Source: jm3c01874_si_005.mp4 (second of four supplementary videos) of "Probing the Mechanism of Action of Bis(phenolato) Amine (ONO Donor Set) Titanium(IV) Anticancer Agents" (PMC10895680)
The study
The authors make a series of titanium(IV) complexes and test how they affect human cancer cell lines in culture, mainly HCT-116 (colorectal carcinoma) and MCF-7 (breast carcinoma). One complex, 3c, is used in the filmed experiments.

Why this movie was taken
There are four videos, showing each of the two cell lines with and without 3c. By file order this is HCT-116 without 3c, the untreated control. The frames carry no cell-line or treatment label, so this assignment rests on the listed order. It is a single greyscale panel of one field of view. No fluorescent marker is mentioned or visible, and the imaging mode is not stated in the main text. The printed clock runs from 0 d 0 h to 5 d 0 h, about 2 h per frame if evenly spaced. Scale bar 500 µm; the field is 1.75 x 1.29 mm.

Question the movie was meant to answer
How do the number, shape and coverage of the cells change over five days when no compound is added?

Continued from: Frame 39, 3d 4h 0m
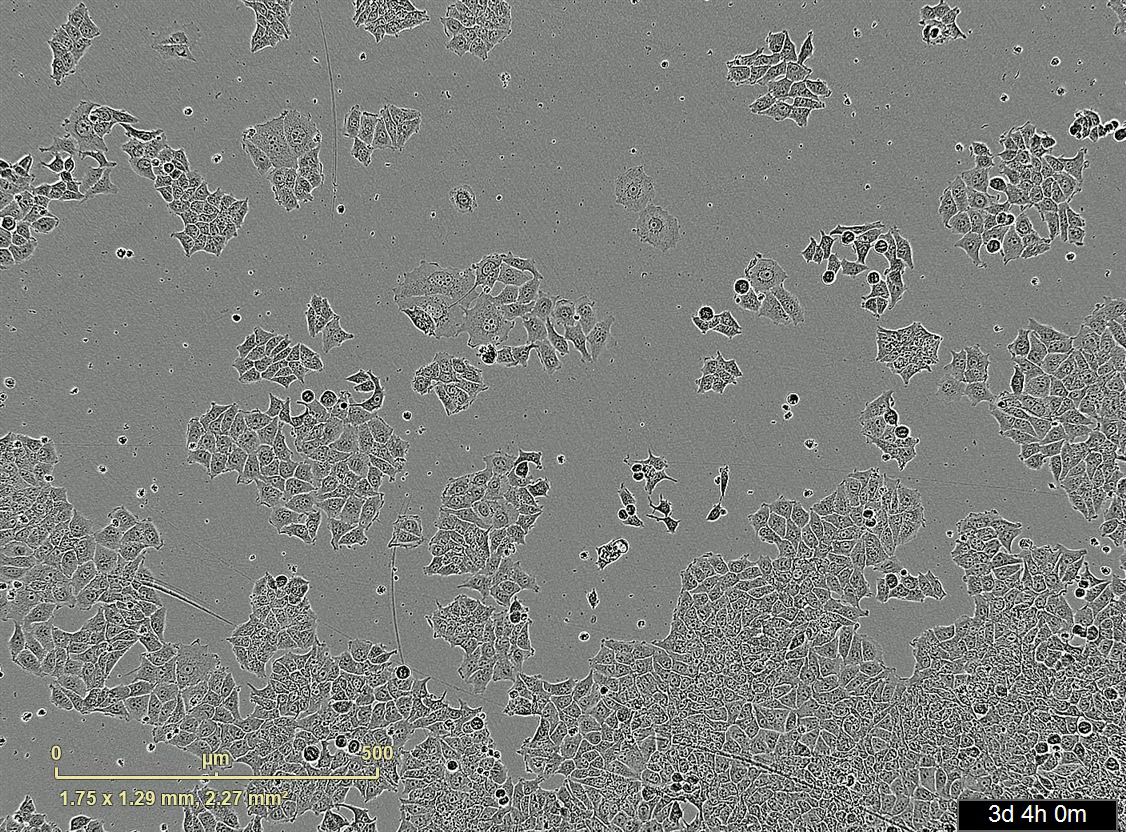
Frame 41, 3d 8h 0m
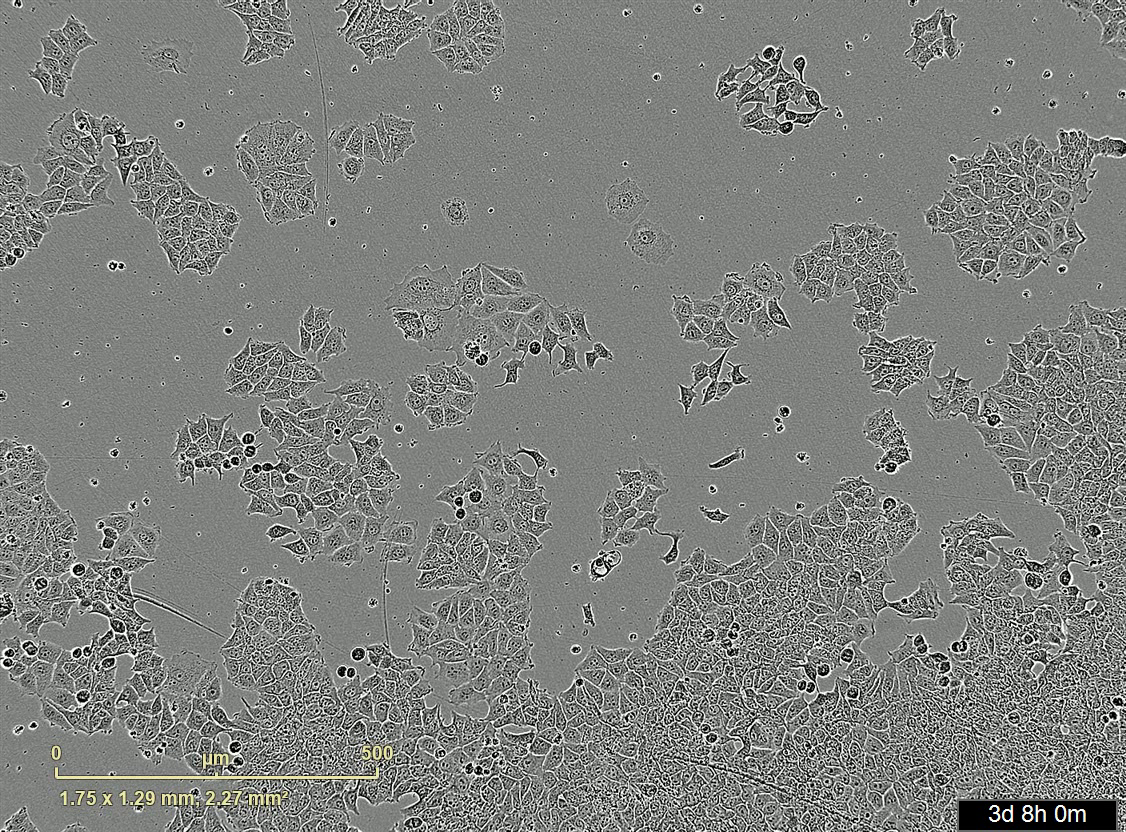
Mitosis explains the ring seen at 4 h at upper right: its round and retracted cells were respreading by 6 h and now form a filled patch of flat polygons. The next waves have begun elsewhere. The topmost right-hand colony, flat at 4 h, gained round cells by 6 h and has opened into thin and round cells. Part of the lower-left sheet has loosened too, and round cells now line the inner edge of the lower-right bay. That edge, still flat at 6 h, had been closing the bay, so probable mitotic rounding can briefly reverse advance.

Cohesion varies among loose cells. The small pairs near the centre have assembled into one cluster, while the two thin sisters beside them stretched a tether by 6 h and have since parted. Coverage still rises, with the central column now fused to the sheet below.

In the upper-left colony, a large flat cell apparently rounded at 6 h and was replaced by flat cells, so size alone does not mean arrest; the upper-centre pair remains undivided.

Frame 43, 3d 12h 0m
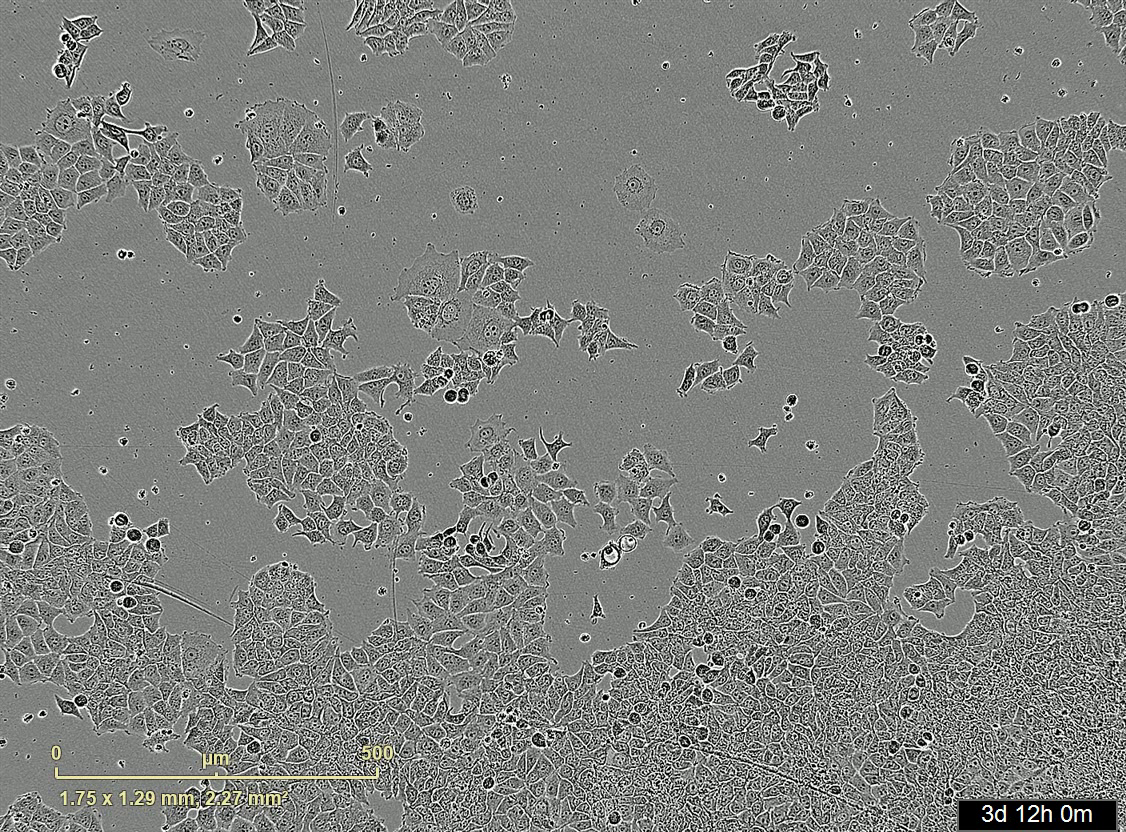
The lower sheet is gaining ground as probable mitoses finish: round cells lining the lower-right bay had flattened by 10 h, leaving a smooth edge, and the bay is now smaller, with its island joined to the sheet on the right. That supports the idea that rounding only briefly reversed its advance. The loosened lower-left sheet has also become flat and more continuous.

Fusion adds coverage without needing new cells. The small colony above the lower-right sheet has merged into it as a projecting column, and the central column has nearly bridged to its right-hand neighbour.

New rounding continues elsewhere. A small central colony, flat at 8 h, had a row of round cells at 10 h and now holds smaller cells plus a round pair. The central column, flat at 10 h, has opened around round and retracting cells, so its outcome is unresolved. The topmost right-hand colony has more small, spread cells but remains a ring, suggesting that rebuilding contacts can lag behind respreading.

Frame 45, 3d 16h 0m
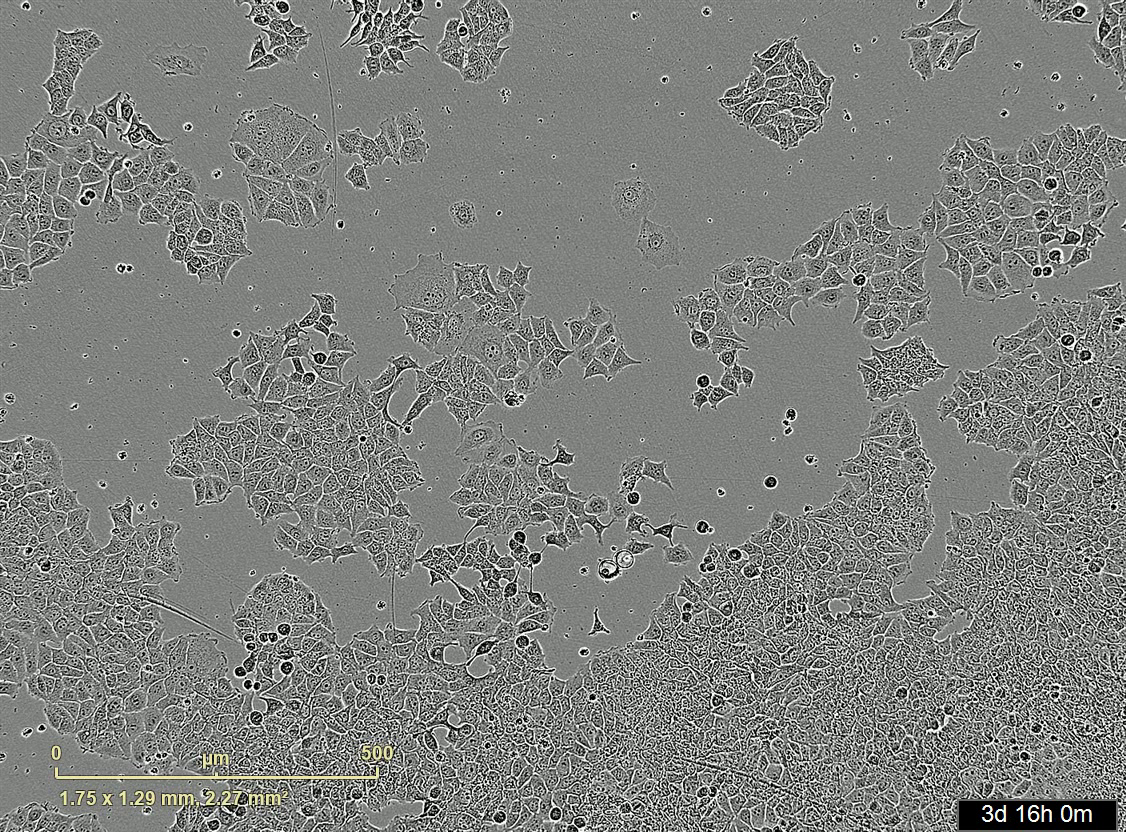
Growth is now filling the remaining gaps from both sides: earlier divisions finish and reseal while new ones start. The topmost right-hand ring, partly filled by 3d 14h, is a compact patch of polygons, so its contacts took hours to rebuild after respreading. Advancing sheet edges have reduced the lower-right bay to small openings, and the upper-right colonies have bridged into one chain.

In the central column, many of the round and retracted cells seen at 12 h have been replaced by small, spread cells, supporting mitosis. Others just beside and below, flat at 14 h, have now rounded or pulled away on thin strands, perhaps retraction fibres. The lower-left dome, flat at 14 h, holds a cluster of round cells whose fate is open.

Two lone cells right of the column crawled as spindles at 14 h and both are round now, one with a small round partner. If mitotic, they show that division does not require neighbours. The upper-centre pair remains undivided.

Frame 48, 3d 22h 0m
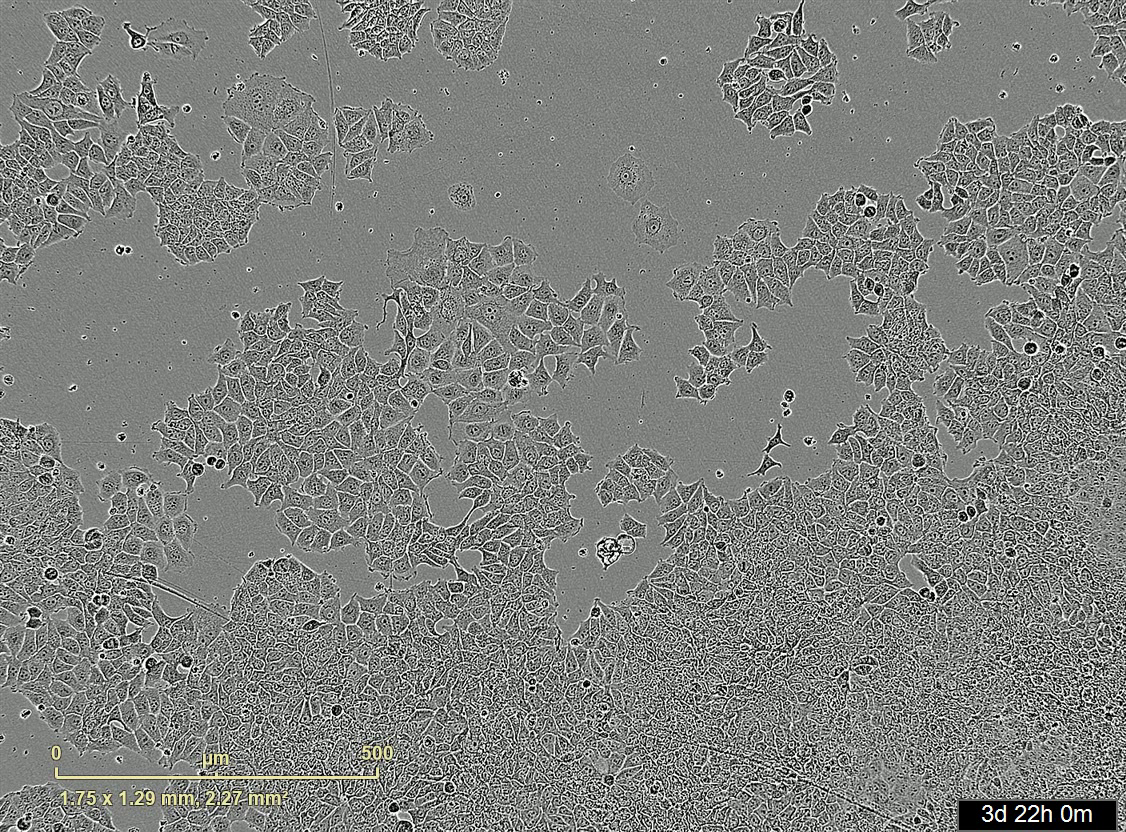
Coverage is rising quickly as the sheets zip together. Opposing edges of the lower-right bay met by 18 h, sealing off a pocket that cells have since narrowed to a slit. The column there bridged to the small colony above by 18 h and has now joined the right-hand sheet too, leaving only a small inlet. Deep in the sheet, cells are smaller and their outlines harder to resolve, suggesting crowding and perhaps overlap.

Divisions left open at 16 h have mostly resolved. The lower-left dome is flat again, and the central column stayed loose through 18 h before resealing onto the sheet below. One lone round cell became two touching spindles by 18 h, which then crawled apart, confirming that division needs no neighbours.

New rounding ran along the upper-right chain at 18–20 h and has largely respread; the topmost right-hand colony is now opening. The bright, foamy body near the centre was once a spread cell; its remains, and the clear, bright-rimmed sphere beside it, had swollen into large vacuole-like bubbles by 3 d 8 h and have not recovered, so this is probably death by swelling. The upper-centre pair remains undivided.

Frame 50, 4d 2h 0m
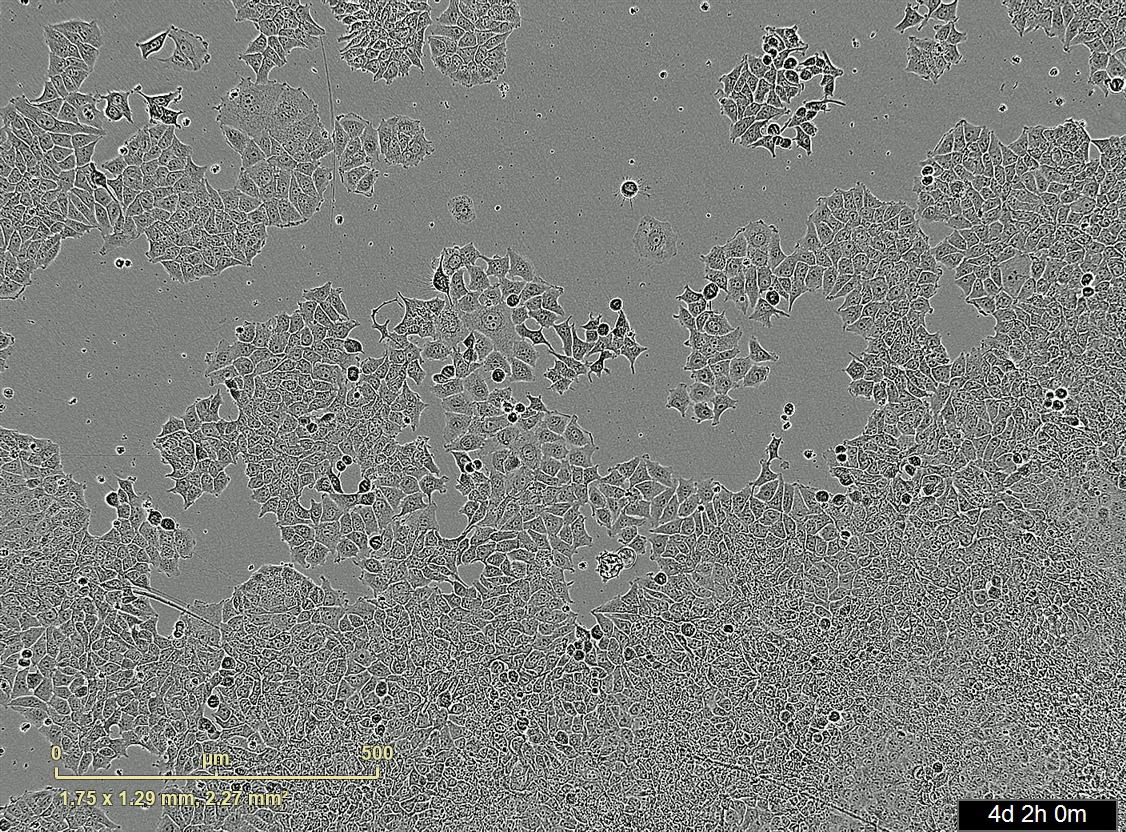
One of the two very large upper-centre cells has finally left its long flat state. Still spread at 4d 0h, it is now a compact sphere with fine radial strands, probably retraction fibres that keep it anchored during mitotic rounding. This weakens my suggestion of senescence for that cell and favours slow cycling, possibly with polyploidy, though detachment or death is possible until it divides or respreads. Its neighbour remains flat.

Elsewhere, the lower-left sheet loosened into many round cells at 0h and is largely flat again, consistent with a fast mitotic wave. Round cells in the central column have partly respread around a small gap, while its right-hand arm and the topmost right-hand colony have opened around round and retracted cells.

Coverage still advances: the slit in the lower-right sheet sealed by 0h, the small colony beside the foamy body joined the sheet, and the upper-right chain has bridged to its neighbour, enclosing a pocket. The two spindle cells met again, and the lower has now joined the sheet edge.

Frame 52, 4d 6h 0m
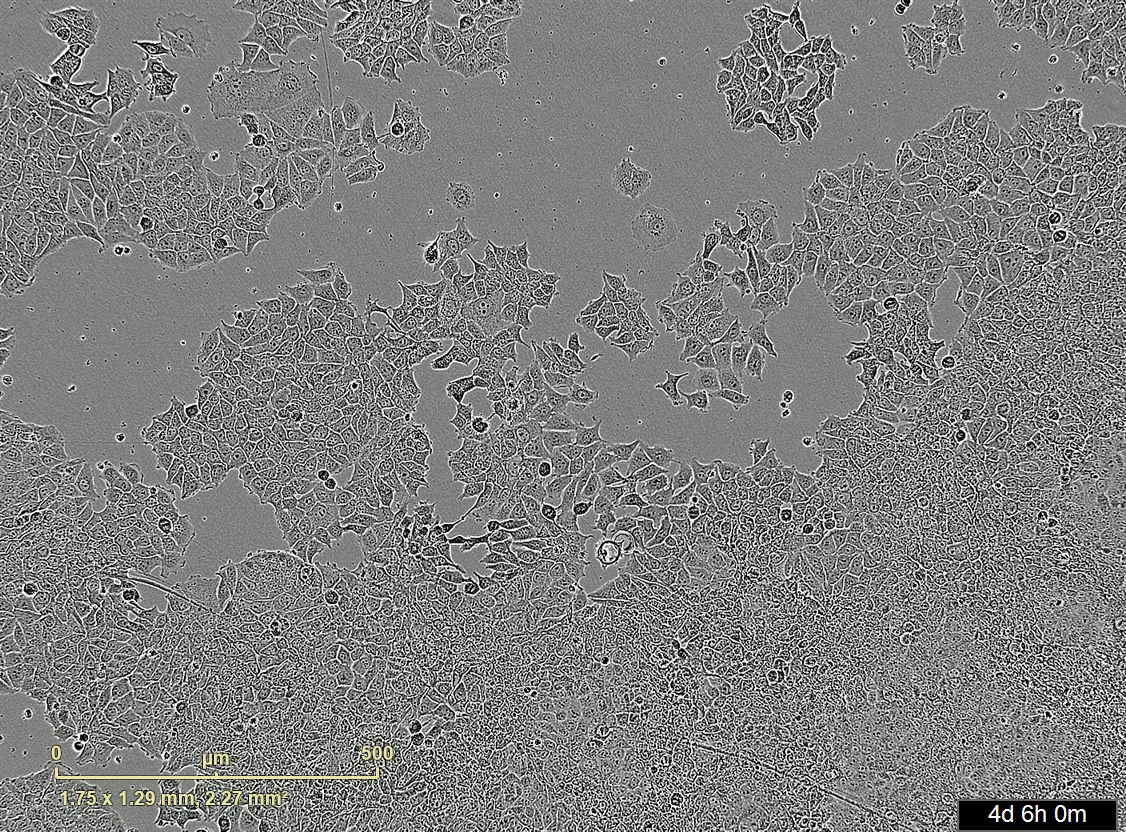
The very large upper-centre cell has divided: its sphere respread within 2 h as two flat halves, and a border between them is still visible. Born at 1 d 18 h and round at 4 d 2 h, it took about 56 h, which rules out death or detachment and fits slow-cycling mitosis. Its neighbour remains flat.

The other waves are also resolving. The topmost right-hand colony now consists mostly of spread cells, still ring-shaped. The gap around round cells in the central column has largely closed. That column's right-hand arm broke by 4 h, leaving its outer cells as a separate flat colony, so loosening during division can occasionally shed an island.

New openings have formed around thin, retracted cells at the column's base, flat at 2 h, and beside round cells in the upper-left colony; both outcomes remain open. Meanwhile cells are shrinking the enclosed upper-right pocket, and the lower sheet looks still more crowded. The foamy body has become a smooth-rimmed shell, which supports death.

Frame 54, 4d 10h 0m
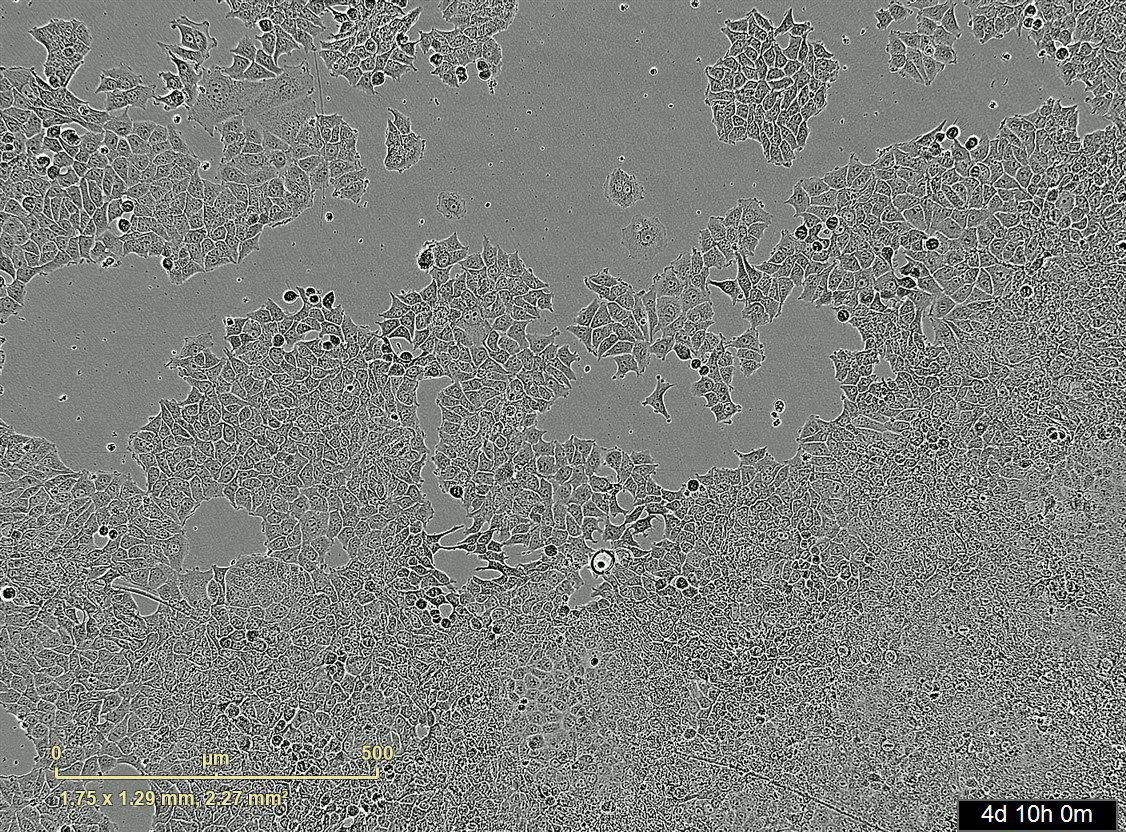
The culture is still adding cells and sealing its gaps, with no sign that crowding has stopped division at the free margins. At the edge right of the dead-looking shell, cells that were mostly flat at 6 h formed a row of round cells by 8 h and are now largely flat polygons with a few small holes, a timing that fits a brief mitotic wave. The rounding in the upper-left colony has resolved too, and the topmost right-hand ring has filled into a compact patch.

Contacts are both made and lost. The island shed from the central column has joined the colony on its right, and the lower-left sheet has met the colony above it, enclosing a pocket. Meanwhile a small group has separated from the upper-left colony, stretching a strand at 8 h. At the central column's base, thin cells remain retracted, so contact repair there is slower.

New rounding has begun along the upper-left sheet, the top of the left-central colony and the upper-right chain. The remaining very large cell stays flat.

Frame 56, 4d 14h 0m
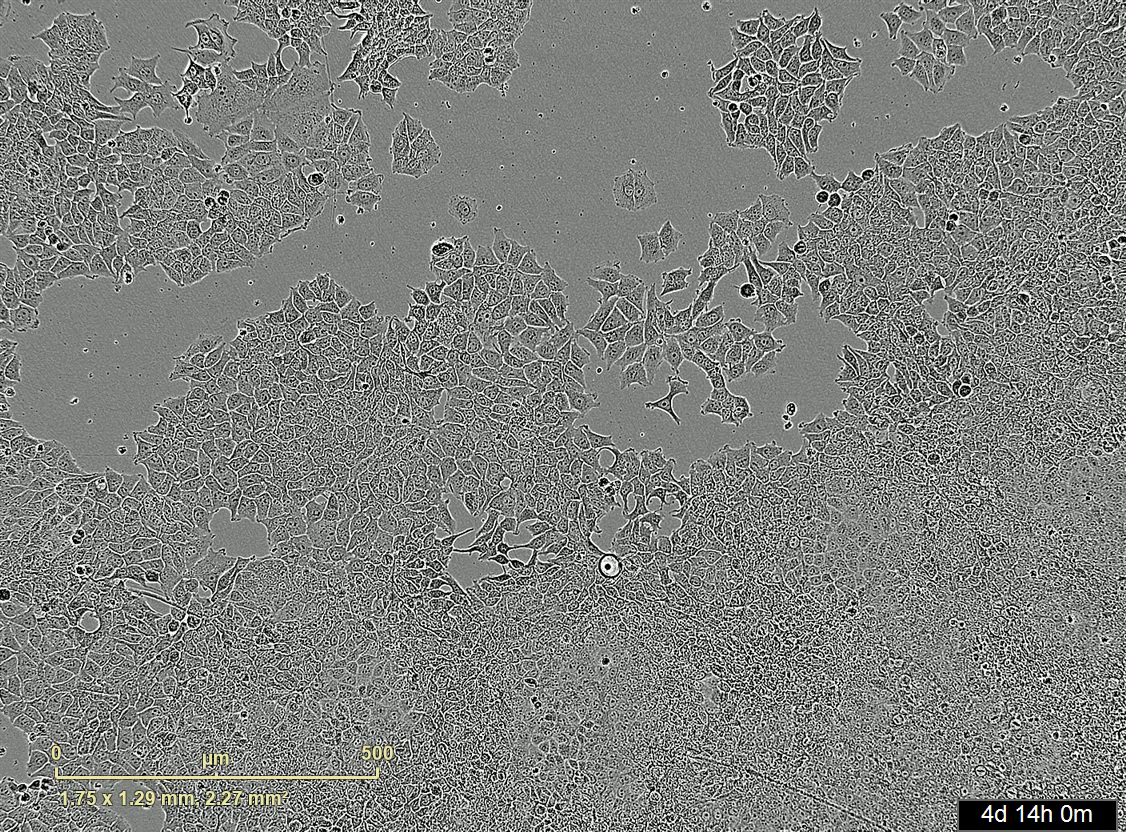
The remaining very large upper-centre cell has apparently divided: it was flat at 10 h, a compact sphere by 12 h and is now two flat cells side by side. My earlier suggestion of senescence therefore looks wrong for both members of that pair; slow cycling fits better, although their ploidy is unknown.

Sheet closure is faster. The long cleft between the left-central colony and the central column zipped from its upper end and is nearly gone, probably as facing lamellipodia met and formed junctions. The enclosed left pocket is shrinking, and the slit below the dead-looking shell closed by 12 h.

Most round cells along the left-central colony and upper-right chain have respread. Upper-left rounding increased at 12 h and has largely resolved, as have doublets in the central column, supporting mitosis. Repair still lags at the column's base, where thin cells remain retracted, and a gap beside the shell has opened. The topmost right-hand colony is loosening again around a few rounded cells.

